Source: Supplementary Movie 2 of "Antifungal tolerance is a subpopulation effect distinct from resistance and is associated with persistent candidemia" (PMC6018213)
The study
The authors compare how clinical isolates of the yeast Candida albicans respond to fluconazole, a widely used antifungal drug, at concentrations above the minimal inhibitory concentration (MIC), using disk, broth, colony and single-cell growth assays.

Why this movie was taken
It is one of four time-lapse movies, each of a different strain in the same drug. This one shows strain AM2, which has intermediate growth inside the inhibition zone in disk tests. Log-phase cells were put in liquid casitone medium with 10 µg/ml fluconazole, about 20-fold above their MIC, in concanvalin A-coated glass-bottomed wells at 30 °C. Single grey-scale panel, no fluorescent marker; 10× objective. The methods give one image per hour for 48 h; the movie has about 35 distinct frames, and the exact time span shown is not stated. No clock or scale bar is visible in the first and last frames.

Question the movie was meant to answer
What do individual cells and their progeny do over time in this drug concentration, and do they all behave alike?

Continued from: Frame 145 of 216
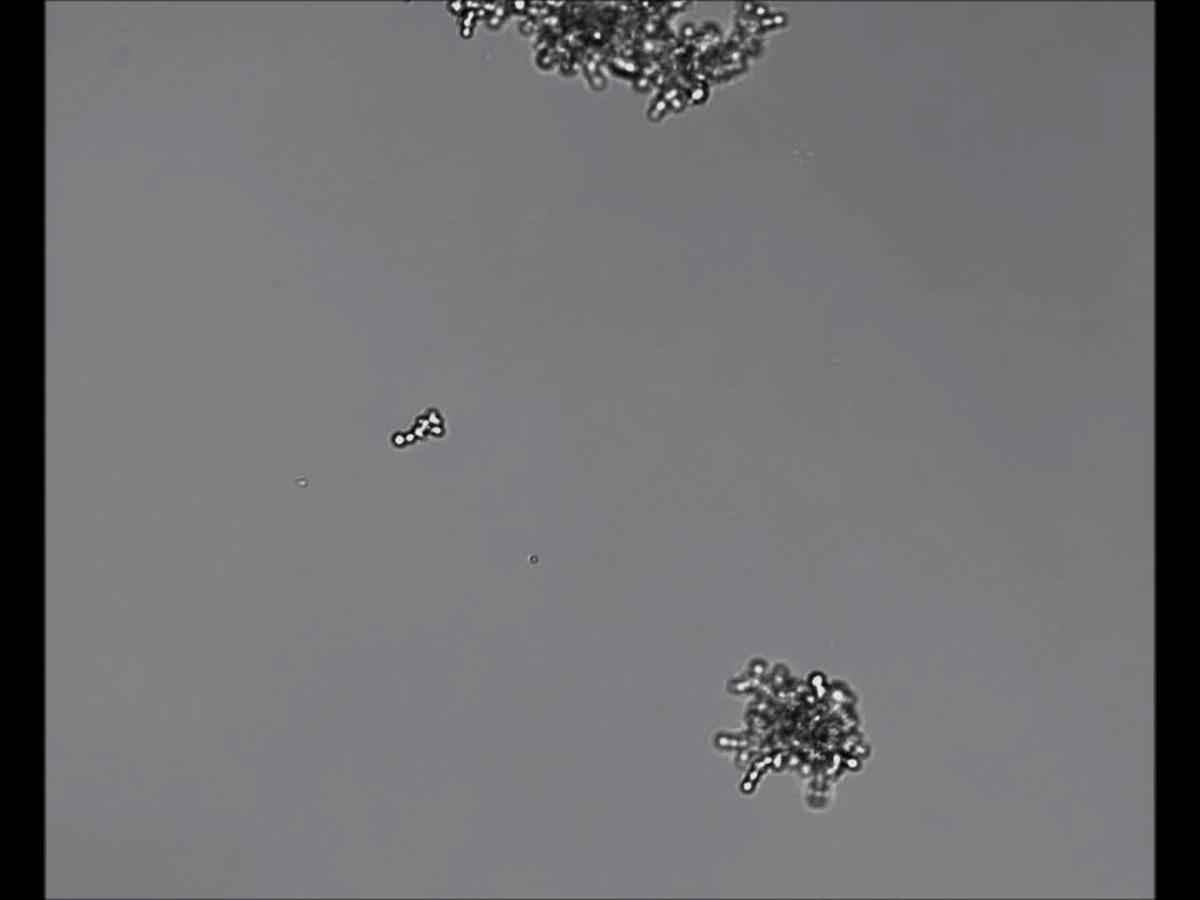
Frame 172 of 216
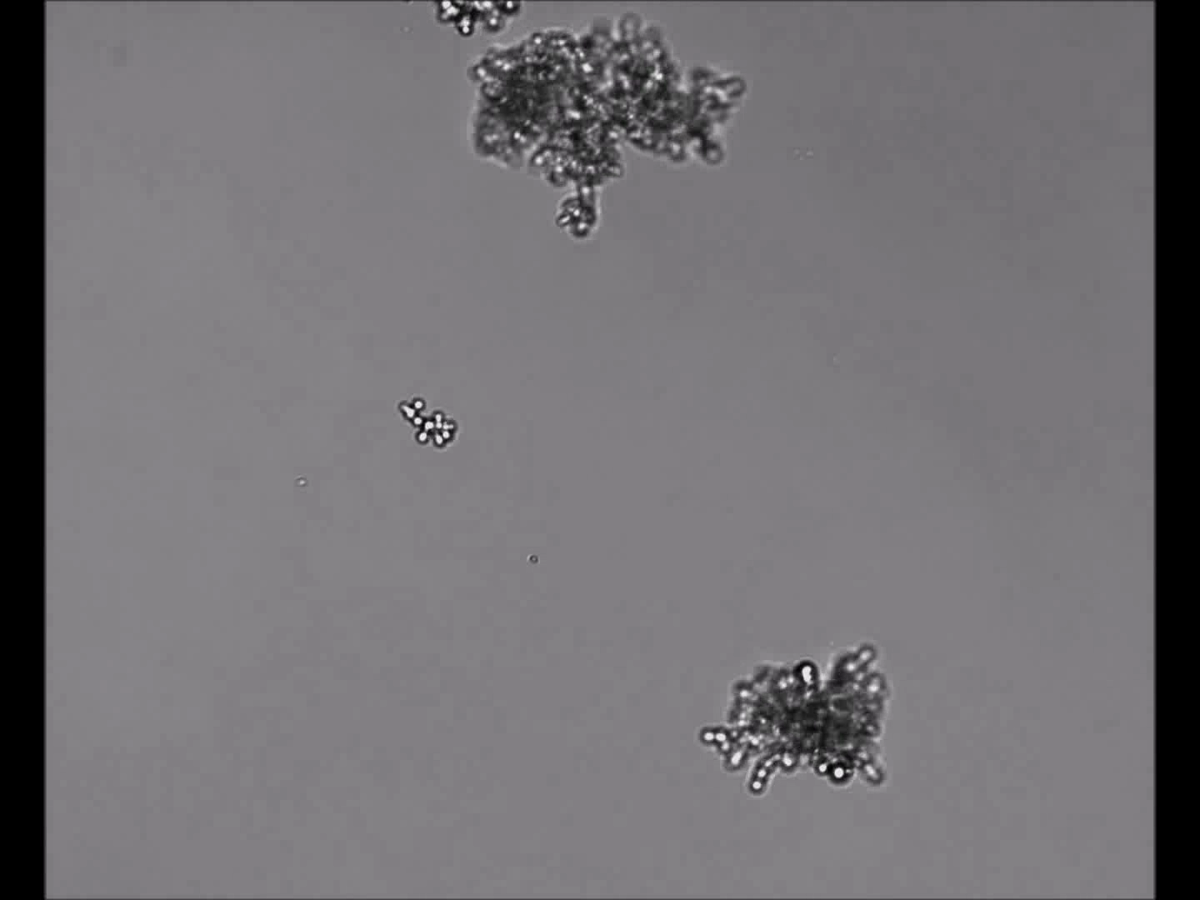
The late-starting founder's lineage buds more actively in the drug again. A small bud on the end cell of its chain and a fainter one on a middle cell appear in the same image; both reach full size in the next, and more cells become visible at the other end. The group goes from about eight bodies to eleven or twelve, and its outline expands by about a third over three images, before it pivots again. Sterol dilution has therefore not arrested these cells. They may have uneven cycle times, or may have adjusted to blocked Erg11, for example by raising its expression, which this movie cannot show. Some of the cells at the far end may have been hidden by overlap before the group turned.

The merged mass slides abruptly into view, so its larger visible area is mostly displacement. It has probably lost its hold on the concanavalin A. The chain beside it, now a small clump, stays behind, so the two were not firmly joined. On the mass, one slender stalk gains a knot of rounded cells at its tip, so budding continues there. The chain-derived cluster widens and its left arm branches, while its core darkens further.

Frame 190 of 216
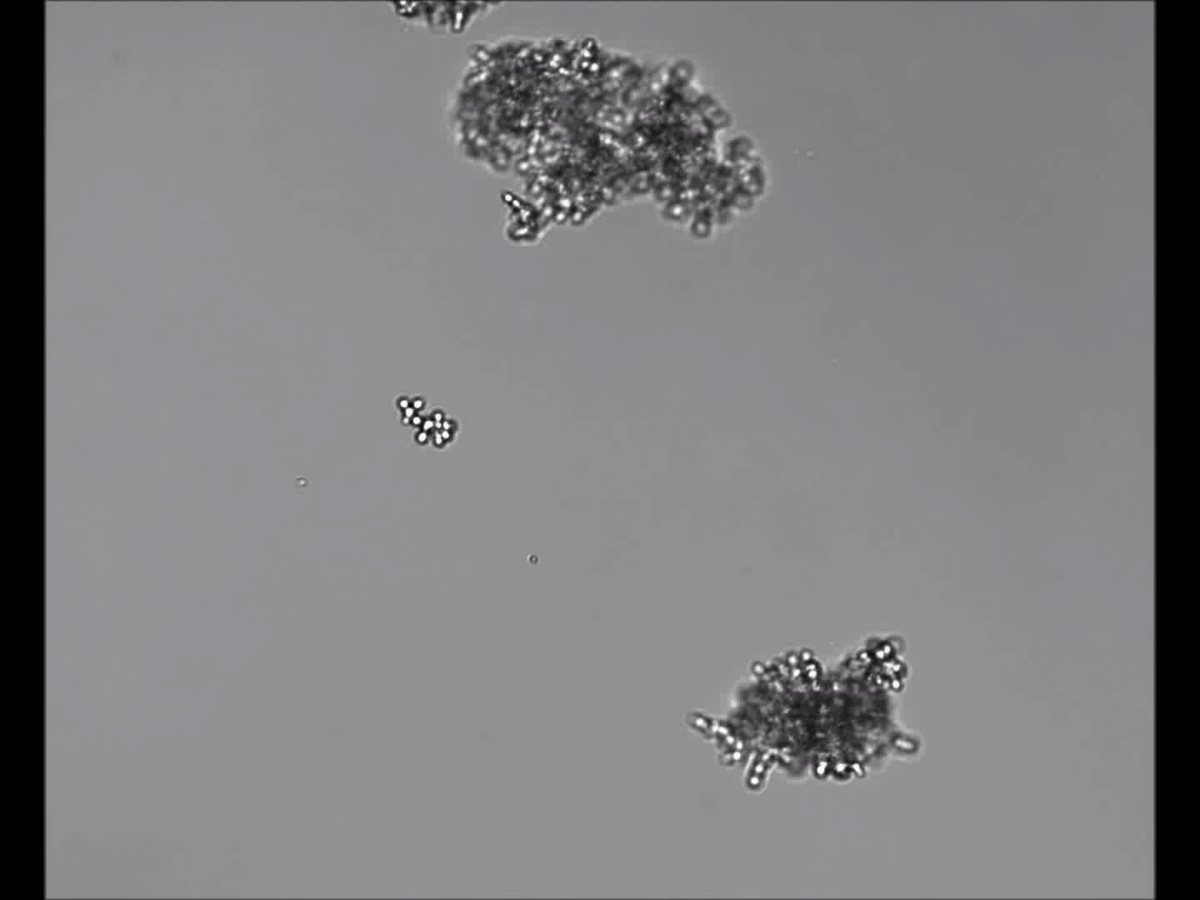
The late-starting founder's lineage keeps dividing in the drug, though slowly. An elongated body at one end of its chain resolves into two round cells, probably a bud reaching full size, and a small new bud then appears beside that end. The group gains only one or two cells while the other end barely changes, so division continues but is uneven among sister cells. That fits cells differing in how well they cope with blocked Erg11, or simply being at different cycle stages.

The chain-derived cluster still grows at its edge: its upper arm first forks at the tip, then carries a knot of round cells. Tilt may have brought some of these cells, and the row along the upper edge, into focus, so not all are new.

The merged mass broadens modestly, then turns as one body, swinging its knotted stalk sideways. This supports weak attachment and tight cohesion between its cells. The neighbouring clump also shifts in and out of view, so its growth cannot be judged.

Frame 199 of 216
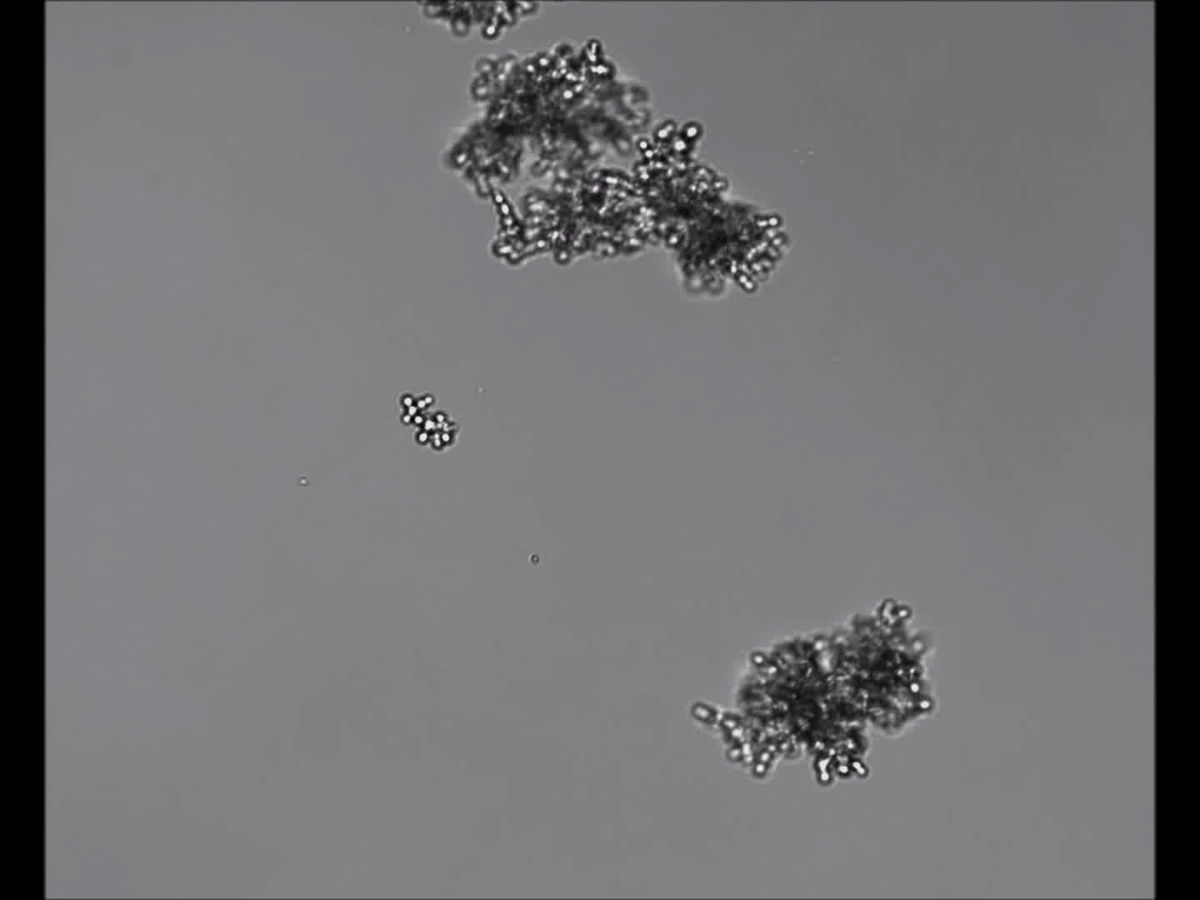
The late-starting founder's lineage adds about one more cell, so its slow division in the drug continues. The small bud near one end of its chain reaches nearly the size of its neighbours, and a new small bud appears on an adjacent cell. The other end again gains no clear new cell, so the sister cells remain uneven in their division.

The merged mass opens out rather than simply growing. A gap appears between its upper lobe and the band of cells below, while the knotted stalk and a few branches still span or border it. My reading of tight cohesion was too strong: the mass is better seen as branching subclusters joined flexibly at a few places, as expected when daughters stay attached within branches but branches merely pack together. The two lobes need not match the two founding groups.

The chain-derived cluster also shows two dense lobes with a cleft between them. This abrupt change is probably rolling or tilting, so its new growth cannot be separated from cells brought into view.

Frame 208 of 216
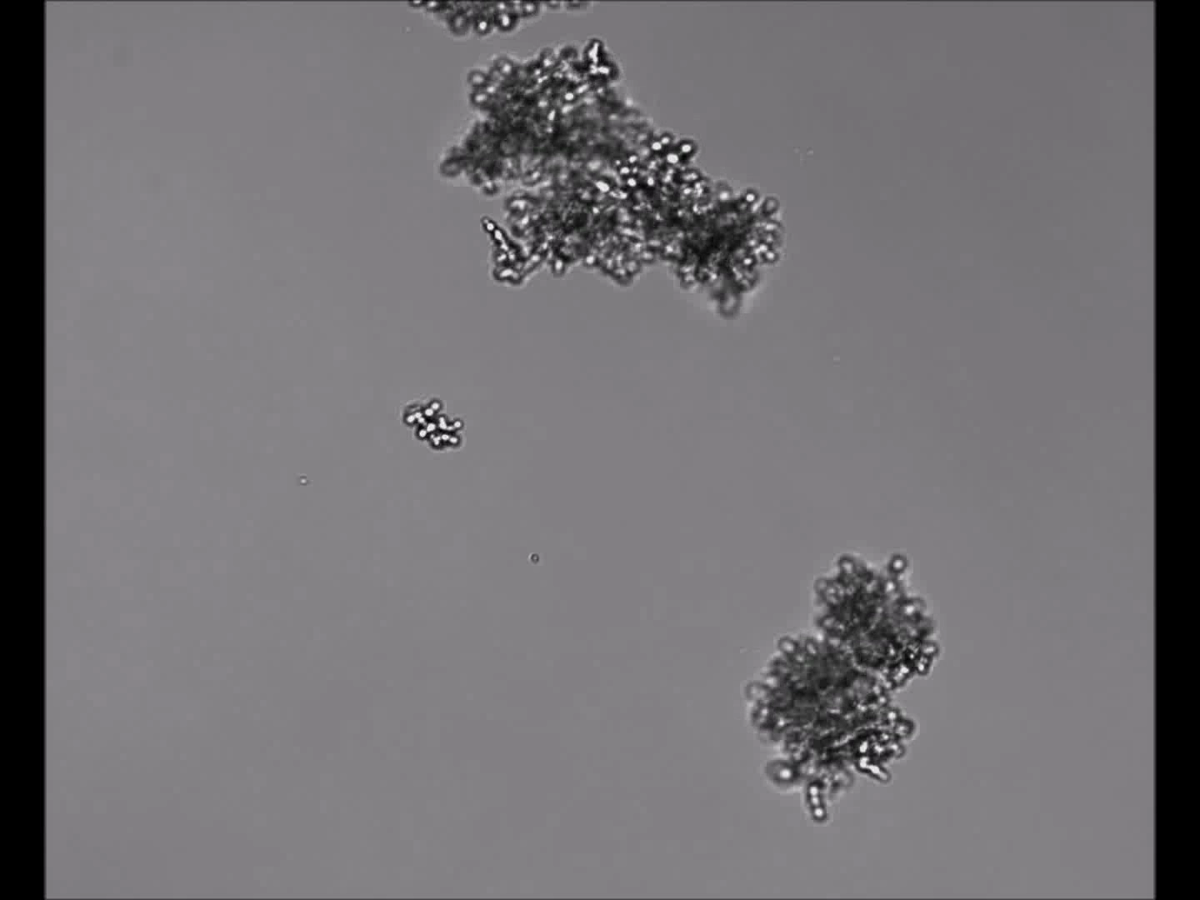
The older lineages mainly rearrange over this interval, so little new growth can be established. The chain-derived cluster turns as a body: one lobe swings above the other, and its left arm disappears from its former position. A row of about three cells now projects below. It may be that arm rotated or another branch coming into focus, so it need not be new. The two lobes stay joined at a clear waist, supporting separate branch systems linked by few connections. One large, blurred body at the lower edge could be a swollen cell, but defocus or overlap would look the same.

In the merged mass, the gap largely closes and the knotted stalk's upper tip now lies free of the upper lobe. The stalk therefore probably lay against that lobe rather than tying the two together.

The late-starting founder's group folds into a tighter clump of roughly a dozen or more cells, with no certain addition. Its lineage remains far smaller than the others in the same drug.

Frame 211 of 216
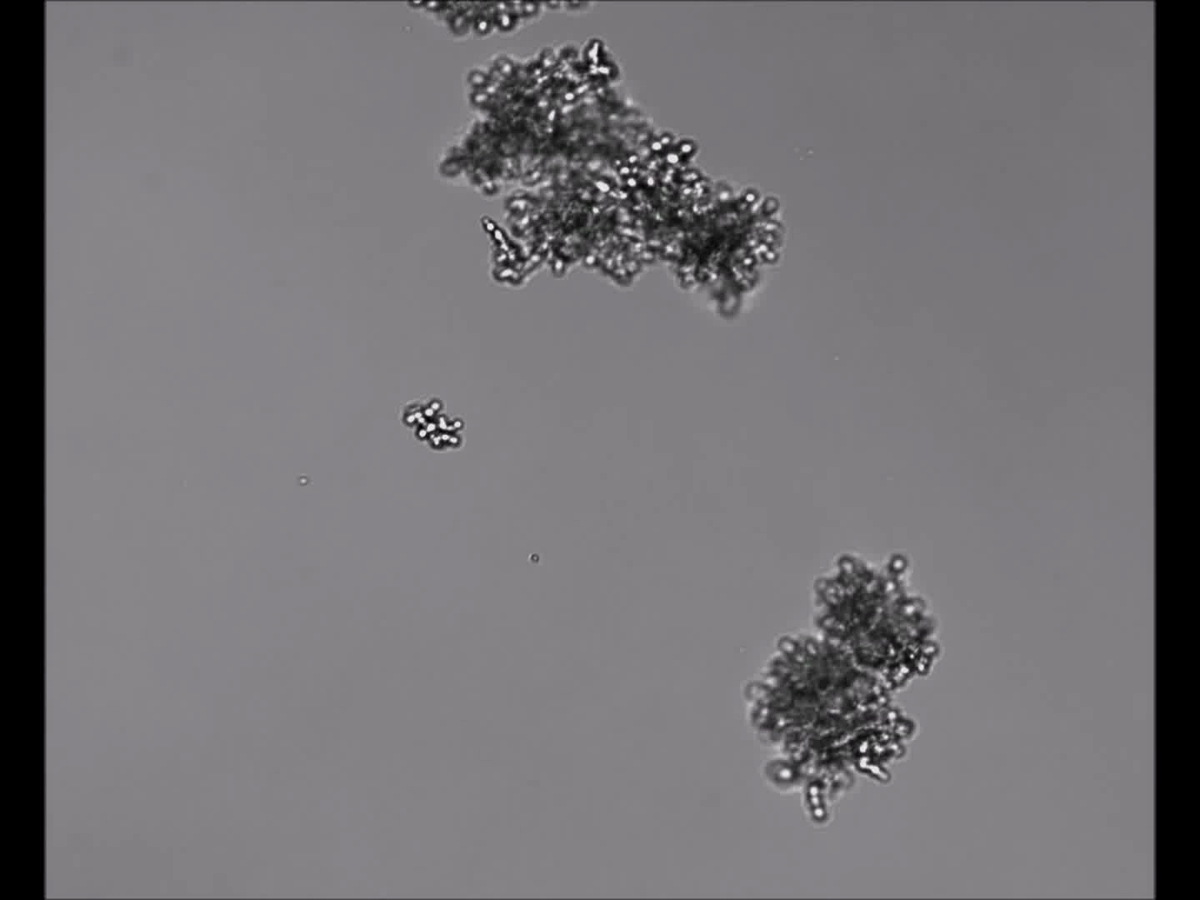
No lineage visibly grows, divides or moves over this interval, because the same image is still being shown. The stillness is therefore not evidence that the drug has finally arrested the cells.

The state reached so far is that all four founding lineages have divided in about 20-fold MIC fluconazole. The three early-growing groups have given rise to dense, branching clusters, while the late starter has only about fourteen countable cells. Much of that gap was there at the start: the founding chain covered about ten times the area of the single cell, and since then the chain's outline has grown about 20-fold and the late starter's about 15-fold. The cluster's figure is an underestimate, since its cells pile up in depth, so the late first division and later slowing probably add to the gap by an amount that cannot be measured. Why these cells differ, whether in residual Erg11 activity, stress response or starting physiology, cannot be seen here.

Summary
*Candida albicans* adds cells by budding, and the new membrane normally needs ergosterol. Fluconazole blocks Erg11 and so restricts ergosterol supply, which in other work slows or stops division more often than it kills. Here AM2 keeps dividing at about 20-fold MIC. The movie holds 24 distinct images, one per nine frames: 23 h if hourly, or about 2 h apart if it covers the whole 48 h.

Three joined groups grow from the start, first by lengthening arms (frames 1–19, three images), then increasingly by rounded buds that stay attached. The single round founder starts late and is three-lobed by frame 46 (sixth image). Its lineage has about eight bodies by frame 118, slows until frame 145 while still enlarging, buds more actively by frame 172, and ends at about fourteen countable cells. The older groups become dense, three-dimensional clusters that later tilt, slide and open into lobes. In the same drug, a cluster of the low-growth strain P87 enlarges about 7-fold by frame 109 and then only about 15% more. The AM2 chain cluster enlarges 6.6-fold by then and roughly triples again, though tilting inflates the last images. Early division thus says little about tolerance; later division does, and makes leftover ergosterol alone an unlikely explanation. Neither sterols nor Erg11 activity is seen.

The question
Partly answered. Founders and progeny can divide in this drug concentration: all four lineages do so (frames 1, 46, 118, 190). They do not behave alike. One founder lags (frames 1–37), its later budding is uneven among sister cells (frames 172–199), and some slender arms stay unbudded while their neighbours bud (frames 73–118).

Final size overstates the difference, because the founding chain began about ten times larger in outline. The late lineage then grew about 15-fold in outline and the chain cluster about 20-fold, an underestimate because its cells overlap. Two groups lie at the edge of view and merge. With four lineages, no drug-free control and no viability marker, the movie cannot give the fraction of growing cells or the drug's effect on their rate.

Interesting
1. Cells shift from elongated to rounded as growth continues (frames 19–73). They may be leaving a pseudohyphal programme or adapting to altered sterols. SC5314 clusters show a similar early shift in the same drug, so it is not special to AM2. I am fairly sure of the shift, not its cause. Drug-free controls, septum staining with calcofluor white and 3D imaging would test this.

2. The lone unbudded founder starts late (frames 1–46), as does a lone unbudded cell in the SC5314 movie. Fluconazole delays bud emergence in other work, which also describes three-lobed "trimeras" of undivided cells (PMC3958355); the three lobes at frame 46 could be one, but no nuclei are visible. I am sure of the lag and unsure of its cause. Tracking many founders with nuclear and *ERG11* reporters would test this.

3. Clusters behave as loosely linked, branching subclusters (frames 199–208). Incomplete daughter separation, perhaps worsened by the drug, could shelter inner cells or shed fragments. I am fairly sure of the flexible attachment and unsure of its effects. Chitinase treatment, gentle sonication and live/dead staining, with and without drug, would test this.

